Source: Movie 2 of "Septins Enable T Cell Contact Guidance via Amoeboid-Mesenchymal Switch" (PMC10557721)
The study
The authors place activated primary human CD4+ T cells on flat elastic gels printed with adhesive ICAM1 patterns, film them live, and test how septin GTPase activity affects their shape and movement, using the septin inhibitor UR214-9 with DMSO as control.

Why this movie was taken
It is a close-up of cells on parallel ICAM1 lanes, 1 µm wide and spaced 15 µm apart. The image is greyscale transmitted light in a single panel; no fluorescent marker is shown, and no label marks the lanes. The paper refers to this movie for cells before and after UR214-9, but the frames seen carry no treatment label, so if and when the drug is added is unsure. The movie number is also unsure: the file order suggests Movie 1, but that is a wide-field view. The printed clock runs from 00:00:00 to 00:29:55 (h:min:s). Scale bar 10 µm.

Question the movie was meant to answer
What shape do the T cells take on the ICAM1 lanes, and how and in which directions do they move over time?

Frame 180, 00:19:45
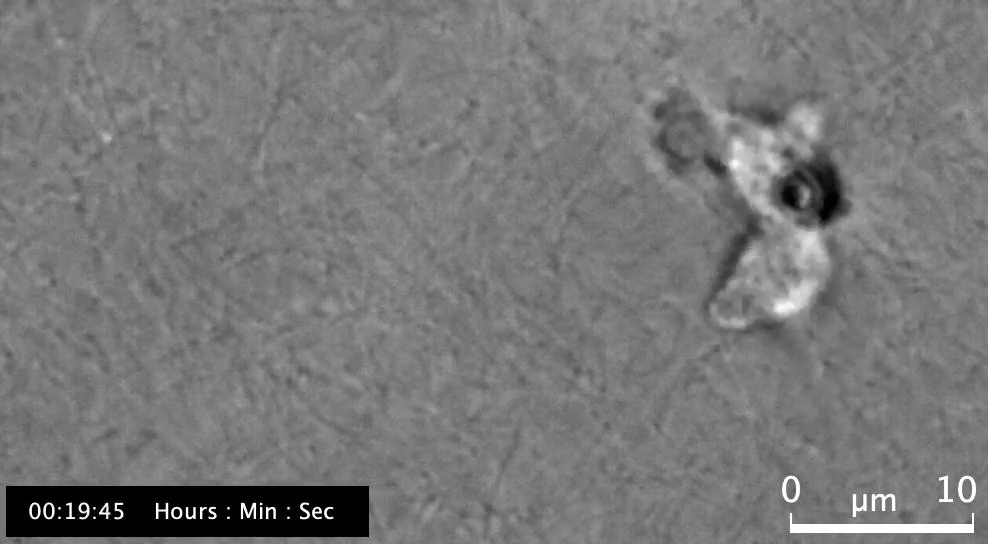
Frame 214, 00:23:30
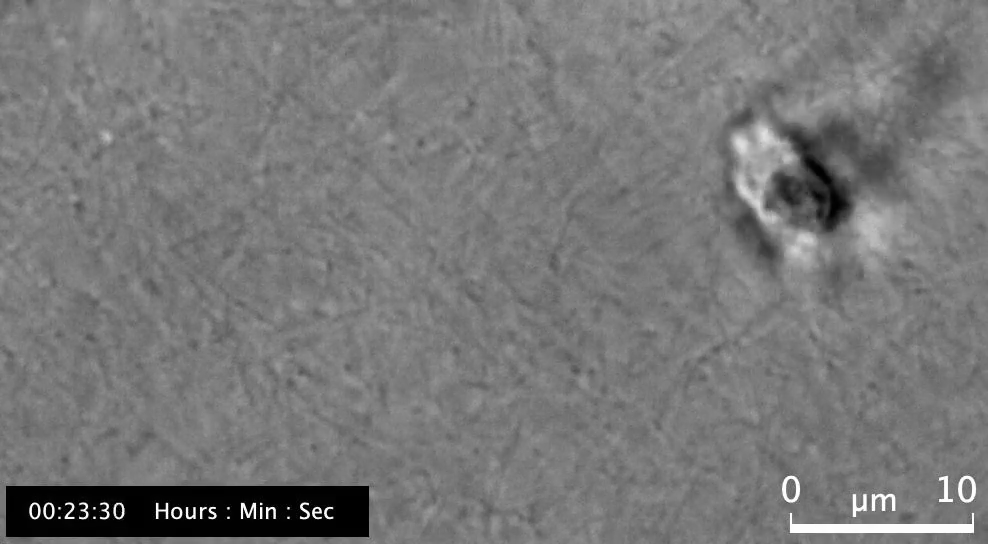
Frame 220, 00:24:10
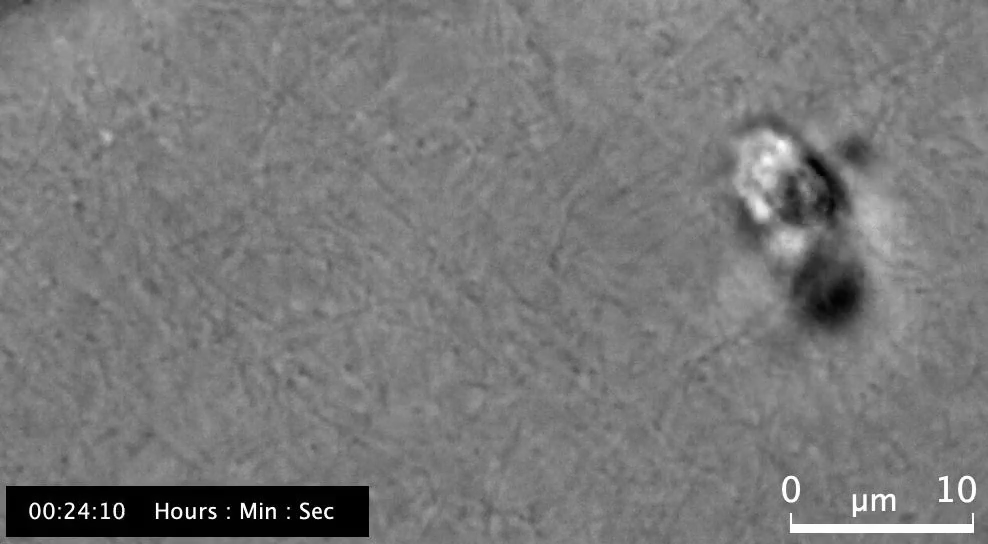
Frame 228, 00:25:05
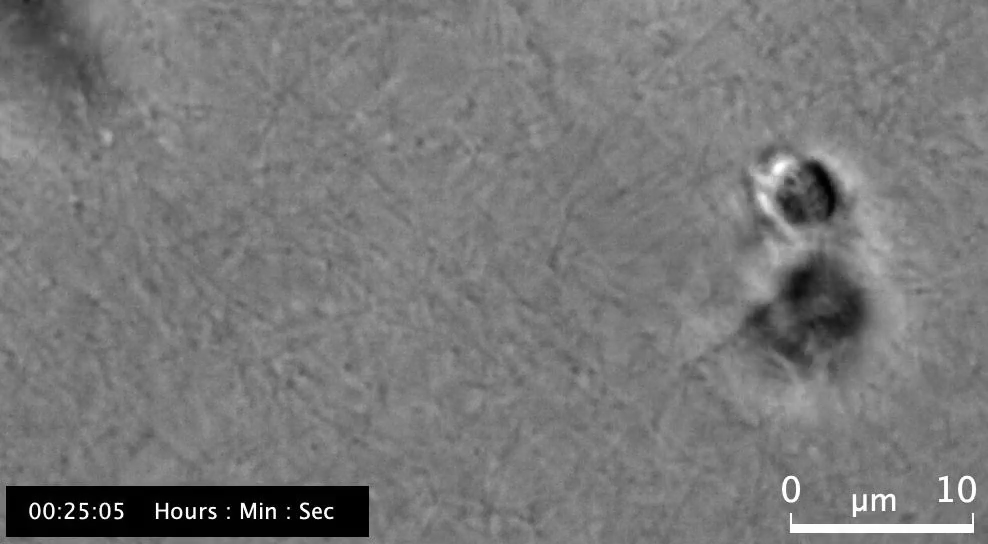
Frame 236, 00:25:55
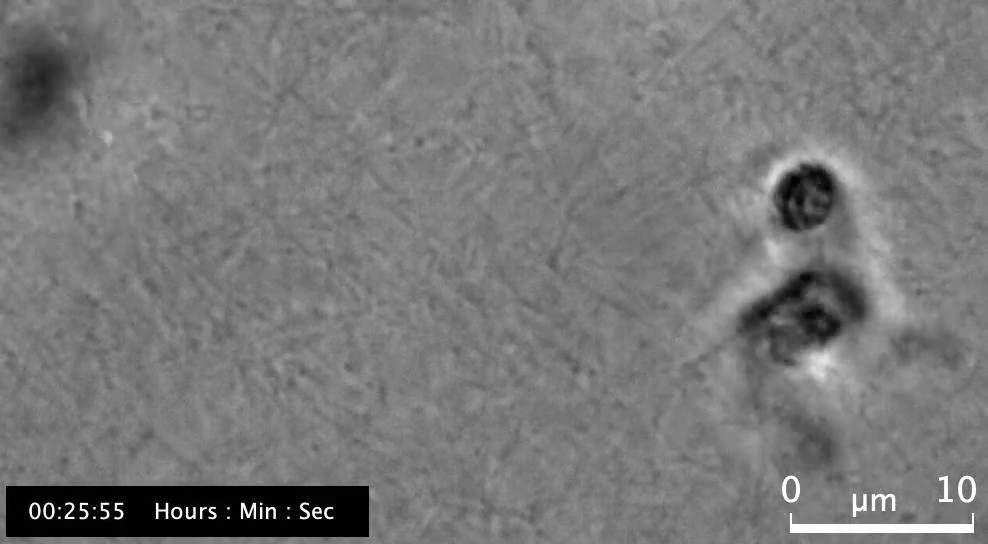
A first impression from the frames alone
The apparent stall and reversal may be the cell passing vertically through the focal plane. Seen: from 19:35 the cell has a light part and a dark part side by side. The light segment drains by 23:05, the light part of the mass shrinks to a crescent by 25:05 and is nearly gone by 25:35, while new lobes are dark and haloed; by 27:15 the whole visible cell is dark. Established: in transmitted light, objects above and below focus commonly have opposite contrast. Inference: the light-to-dark conversion proceeds part by part, as if the cell drained from one depth to the other. The low in-plane speed after 19:45 and the 'old rear becomes front' event at 24:10 could then be the flat projection of a continuous 3D turn, not an arrest and true repolarisation. Slow focus drift is a competing cause, but it should alter the cell and its surroundings together, whereas the light and dark parts coexist and change at different times.

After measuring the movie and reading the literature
T cell seems to leave the focal plane
In one filmed T cell, parts that turn dark and blurry are probably leaving the plane of focus, but this flat movie cannot tell whether the cell truly paused and turned or kept moving up or down.

The question is whether this T cell really stopped and reversed, or only looked so because it moved through the plane of focus. The needed test, depth over time, cannot be run: there is no z-stack, and both sibling movies are fluorescent. All statements concern one cell and one event.

What is seen. Light and dark parts coexist from 19:45. A lower light segment shrinks from 18.5 to 5.0 um2; a blurred dark lobe later fills its place, from 3.0 to 33.2 um2 in about a minute. By 27:15 all that remains is dark and blurred. The conversion is not a steady drain: the upper light crescent fades and returns, and changes in sharp light area do not mirror changes in blurred dark area (r = +0.44).

Movement out of focus is the best reading, about 80%. The rear ball drops from sharp to background level in about 20-40 s, while nearby background stays at r = 0.944 over the first four of those frames. Neighbouring cells pass as blurred dark or blurred light shapes, and bright-field contrast is known to reverse through focus for small phase objects (PMC3928359). Against this, the ball is dark while sharp, so contrast sign alone does not give depth. Focus drift is also present: background correlation between keyframes 181 and 241 is only 0.49-0.58, and compression may hide faint change.

Whether the cell paused is undecided. The ball stays within about 1.7 um from 19:45 to 26:30 and remains sharp. That looks like waiting, yet a tall cell sliding vertically through a gap would also show a fixed, sharp cross-section. The ball's area halves near frame 223, so it may not be one structure. An arm at the upper right disappears as the lower lobe grows, which hints at a switch of fronts but does not prove one. I weigh wait and continuous passage equally.

The setting matters. The text passages, Figures 2-5 and SI3 concern flat patterns or signalling. This file shows fibrous texture, and a sibling is labelled Collagen-1. A 3D fibrous medium is likely but inferred, and the file may not match the legends. There, leaving focus is expected, and CD4+ T cells alternating runs with local scanning in collagen are long known (PMC2276041).

Verdict: movement in depth likely and ordinary; the claim of no arrest remains untested.

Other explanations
1. Continuous 3D turn with no arrest (first reader; about 40%). For: parts leave focus; a ball fixed in plane is what a passing cross-section at a pore would look like. Against: light loss and dark gain are not matched in time, r = +0.44; crescent re-brightens; one arm withdrawn as another grows. None of these excludes it.

2. True wait with choice between arms, then quick passage (about 40%). For: ball range about 1.7 um over nearly 7 min, arm swap. Against: ball area halves and its identity is uncertain; no depth data.

3. Slow focus drift alone (about 5%). For: background decorrelates over the same window. Against: mixed signs at once; lower lobe sharpness goes 2.4 to 4.4 and back to about 3; fast loss of focus with background r = 0.944 over four frames. Drift probably contributes.

4. Thickness, rounding or content rather than depth (about 10-15%). For: sharp dark round ball with internal structure. Against: new dark lobe first appears blurred, tail blurs as it moves.

5. Two cells meeting (under 5%). Against: parts are linked and form one body by frame 246; transmitted light cannot exclude it.

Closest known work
PMC2276041 (opened by keyword), the nearest: CD4+ T cells in 3D collagen alternate persistent runs with localized scanning, with 3D-reconstructed paths. Same: apparent pause, probing, new direction. Differs: no analysis of a single light-to-dark event. What is left as new is only this unverified single example.

PMC5614560 (opened by keyword): neutrophil-like cells in collagen by lattice light-sheet; turns measured in 3D and tied to pseudopods; structures hidden in 2D projections. Differs: cell type and method.

PMC3928359 (opened by keyword): bright-field phase point-spread function changes from negative to positive through focus. Differs: tiny phase objects, not whole cells.

PMC7265309 (abstract opening only): dendritic cells retract remote protrusions; similar to the arm swap.

PMC6627020 (abstract opening only): stepwise nuclear passage through 3D pores in tumour cells.

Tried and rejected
My first draft read the still, sharp ball as proof of a wait. Rejected: a tall cell crossing the plane gives the same picture, the position range is about 1.7 um rather than 1.25, and the ball's area halves. Whole-cell light/dark area: halos enter both classes. Sharp/blurred classes: blurred light is mostly halo, and thresholds tie the dark classes together. Fibre displacement maps: arrows fall on the cell and halo. Bead tracking failed. Background jumps at frames 60, 120, 180 and 240 fit compression keyframes. Far background at frames 241-245 (r 0.859) contained another cell, so the middle patch was used. Three searches for a companion paper found none.

